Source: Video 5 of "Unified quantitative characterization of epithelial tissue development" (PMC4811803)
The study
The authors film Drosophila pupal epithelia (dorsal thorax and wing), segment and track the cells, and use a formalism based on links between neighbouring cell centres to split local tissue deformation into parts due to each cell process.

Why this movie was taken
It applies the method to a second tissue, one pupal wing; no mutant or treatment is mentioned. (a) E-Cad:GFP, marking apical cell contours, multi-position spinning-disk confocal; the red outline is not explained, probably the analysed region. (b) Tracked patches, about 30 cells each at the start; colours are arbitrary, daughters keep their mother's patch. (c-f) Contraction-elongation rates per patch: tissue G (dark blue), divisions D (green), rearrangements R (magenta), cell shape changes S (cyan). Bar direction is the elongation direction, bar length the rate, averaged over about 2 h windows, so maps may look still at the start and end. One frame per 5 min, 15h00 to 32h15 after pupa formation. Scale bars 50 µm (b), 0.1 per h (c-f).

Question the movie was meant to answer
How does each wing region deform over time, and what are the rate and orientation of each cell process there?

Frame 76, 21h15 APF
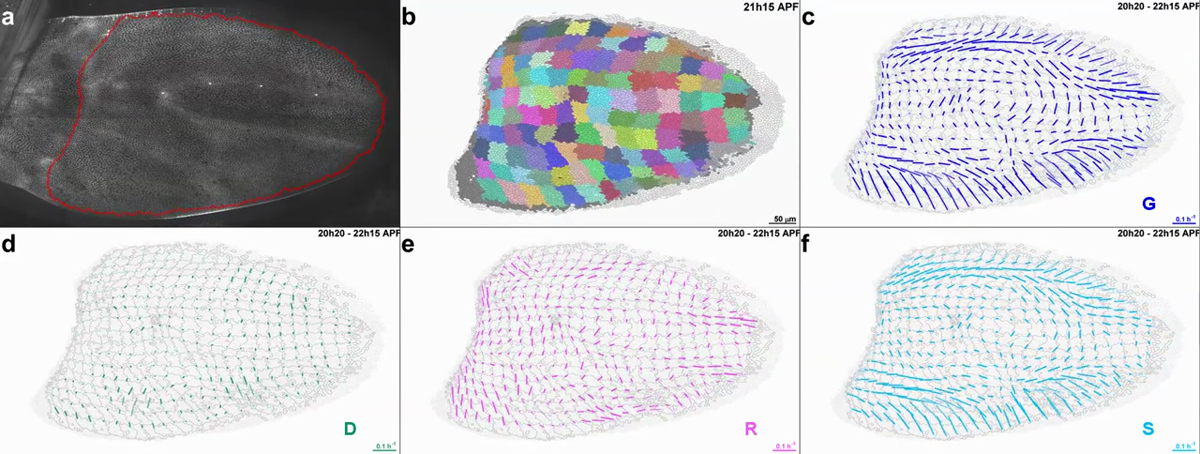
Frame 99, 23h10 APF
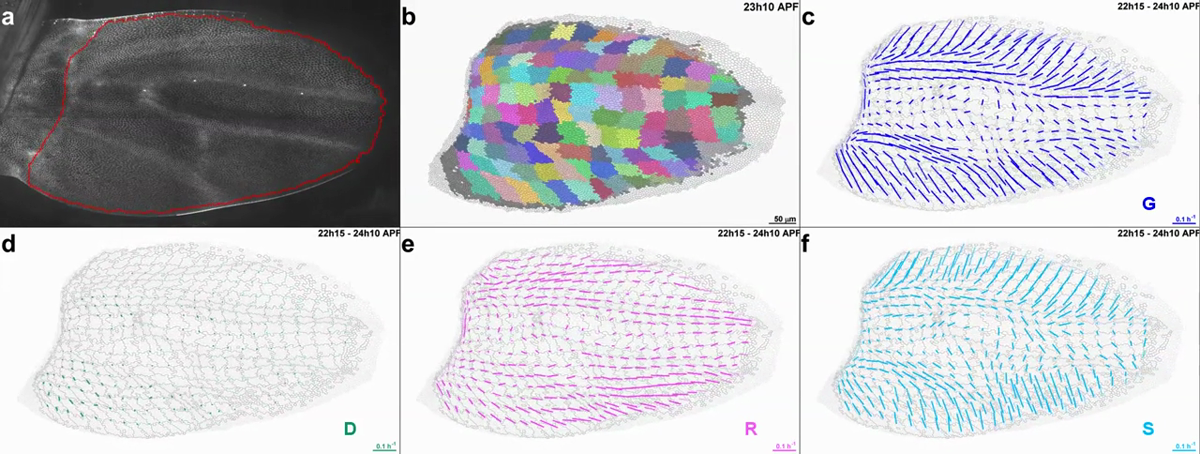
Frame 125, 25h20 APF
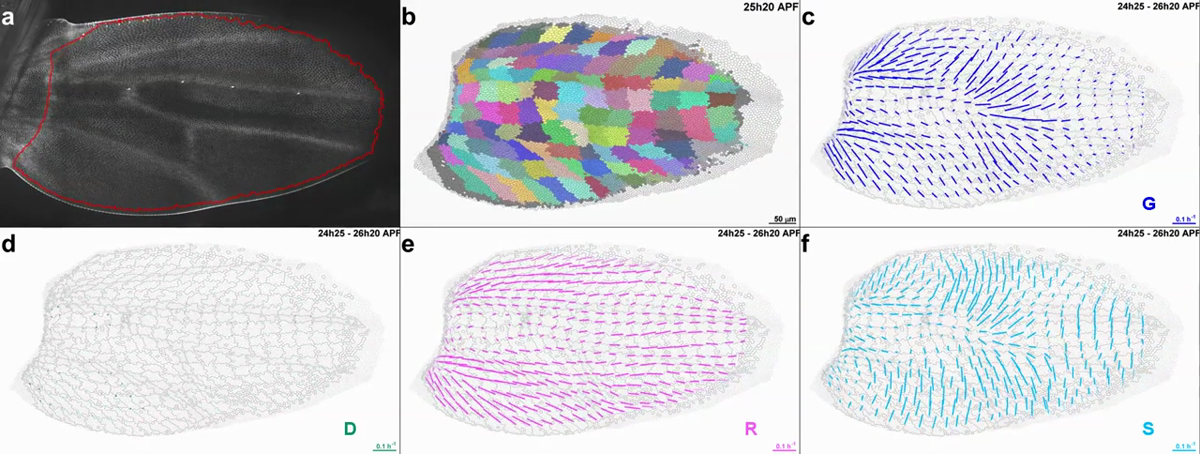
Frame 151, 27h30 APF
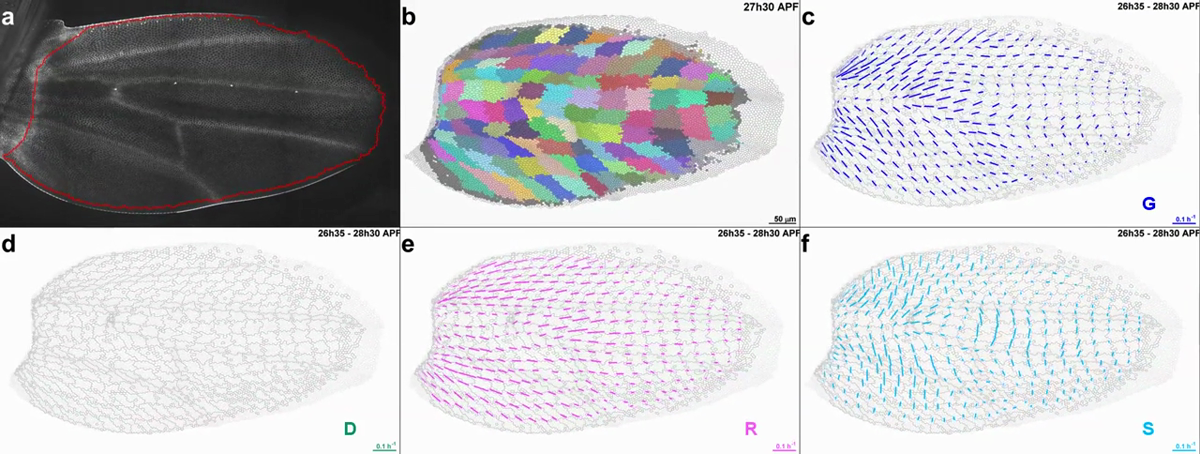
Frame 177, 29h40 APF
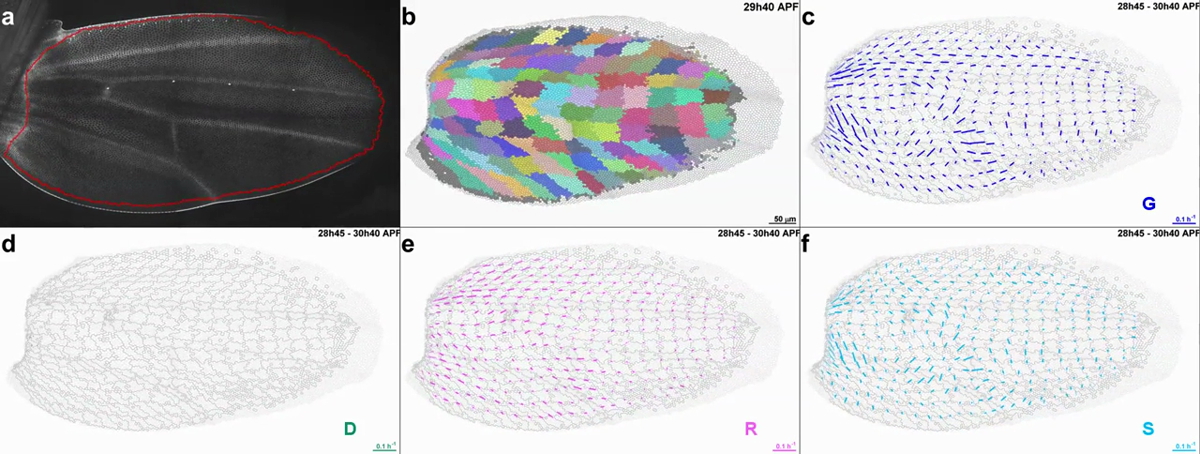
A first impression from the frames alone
A deformation front sweeps hingeward and leaves non-deforming tissue behind it. Net-elongation bars form a mirror-image fan converging between L3 and L4. From about 23h to 28h the fan moves from the distal blade to near the anterior crossvein, and tissue distal to it almost stops deforming. Uniform easing of the hinge pull should weaken the pattern everywhere, not move it. Other work places a Dumpy-rich cuticle attachment stripe between L3 and L4 (PMC4574473), so the front could mark progressive detachment. A spreading region of stiffened tissue behind it is an alternative. Both are inference.

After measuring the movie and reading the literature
Wing flow towards the hinge stops tip-first
In the one fly pupal wing filmed, tissue flow towards the hinge shuts off in sequence from the wing tip inwards (4 of 4 tracked landmarks), and between two central veins a small patch of faster tissue travels hingeward just ahead of the stopped tissue, for a cause that this movie cannot show.

Limits first: one wing, no second wing movie, no depth, Dumpy or force data. No cause could be tested. Whether the pulse described below is special to the L3-L4 region was not tested properly, and the one control band spoke against its area part.

As the hinge contracts it pulls the blade towards the body while the margin is tethered to the cuticle. The first reader saw a fan of deformation bars between veins L3 and L4 retreat hingeward, leaving quiet tissue behind. It does.

Because the bars are 2 h averages, I measured motion directly. All 4 of 4 bright landmarks slow in sequence, tip first (23.2, 24.5, 25.7, 28.1 h), from 7-8 to about 1 px/h. All 3 of 3 intervals between them stretch in the same order, which uniform drift cannot imitate. The stop is sharp in only 2 of 4; the proximal two ease smoothly. Patch flow gives a front of 37 px/h, about 69 µm/h, roughly four times tissue speed, so cells do not carry it; raw images agree. Arrest runs distal-first in 5 of 5 bands, margins before centre, so the fan is the tip of a blade-wide V. Uniform easing still explains 94.6 percent of central speed variance, and tissue behind the front is slow, not still.

Between L3 and L4 a local speed maximum travels hingeward in 7 of 9 windows from 23.2 to 27.2 h, though only 1 of 4 landmarks shows it clearly. Projected area dips and recovers in 4 of 6 plotted squares there, and in 5 of 9 in the raw image, in sequence; 4 of 9 anterior control squares dip too, all at one time. I therefore trust the speed peak more than the compression.

Detachment of the Dumpy stripe is neither shown nor excluded. In 4 of 9 tracer lines the centre lagged its flanks and caught up, as release predicts; in 5 of 9 it did not, and most of those overshot. Closing of the two wing layers, due from about 20 h, could mimic such motion in projection.

The source paper draws the sweep in its video; its text, Figure 5 and supplement give averages. The core is already published: PMC4574473 reports the fan, the reorientation between L3 and L4 at the Dumpy stripe, and shear decreasing "beginning distally and proceeding proximally". What remains is the front speed and the travelling speed peak in one wing; I could not view that paper's shear video. Depth-resolved imaging of both layers with tagged Dumpy, in several wings, would decide.

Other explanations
(a) Re-apposition of the two wing layers closing from tip and margins, a shrinking bulge seen in projection. For: second apposition is dated to about 20 h, and the ventral layer bulges distally earlier (PMC10897427); recovering area dips and brightening look like a passing slope or focus change. Against: axial stretch remains afterwards. Untested: no depth data. About 30 percent, overlapping with adhesion in the main explanation.
(b) Wave of stiffening or active apical contraction and relaxation. For: area dip with brightening. Against: no myosin or force data; the area dip is not specific to L3-L4 in panel a (4 of 9 control squares). About 15 percent for the pulse.
(c) Uniform easing of hinge pull. For: 94.6% of speed variance; smooth curves fit 2 of 4 landmarks better. Against: sequential stopping in 4 of 4 landmarks, sequential stretching of 3 of 3 intervals, an internal speed peak in 7 of 9 windows. About 10 percent as sole cause.
(d) Tissue flow carrying the pattern. Rejected: 37 px/h front versus at most about 9 px/h tissue; different cells stop in turn.
(e) Averaging, drift or stitching artefact. Rejected for the front: 5 min landmarks, drift-free distances and two panels agree; no duplicate frames. Less firmly rejected for the area dip, because the control band also dips.
(f) Distance-dependent relaxation of a viscous sheet with cuticle friction. Not tested and not excluded for the front; hard to reconcile with the internal speed peak. About 15 percent.

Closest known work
Nearest: PMC4574473 (opened): wild-type pupal wing shear is fan-shaped, with "a sharp reorientation between veins L3 and L4" at about 21 h at the Dumpy stripe; it "decreases over time, beginning distally and proceeding proximally", ending by about 32 h. That is the stated observation, same tissue and stage. Left as new: a front speed, arrest times by landmark and band, and the travelling speed maximum, in 1 wing. Its passages I read do not mention these, but I could not view its shear video, which may show them.
PMC11806038 (opened): fastest flow centrally, slowest distally; gradients lessen from 24 to 32 h; no front in passages read.
PMC10843330 (opened): shear in four blade subregions, not a front.
PMC10897427, PMC11058509 (opened): layer apposition; apical relaxation at protrusion disassembly; no flow front in passages read.
PMC7617321 (opened): Dumpy loss lowers tension; no front in passages read.

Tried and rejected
Easing fits: worse than a sharp break in 2 of 4 landmarks, better in the other 2. Uniform easing model: 94.6 percent of variance, but misses the travelling ridge. Brightness as a marker of the front: faint tongue, ambiguous between focus, height and E-Cad. Catch-up of held-back tissue: 4 of 9 lines for, 5 of 9 against. Anterior band as area control: dips in 4 of 9 squares, all at 23.3 h; this may be a flow error, but it counts against specificity. Bar segmentation was run but not used, because bars merge and are 2 h averages. Notum viewed only.

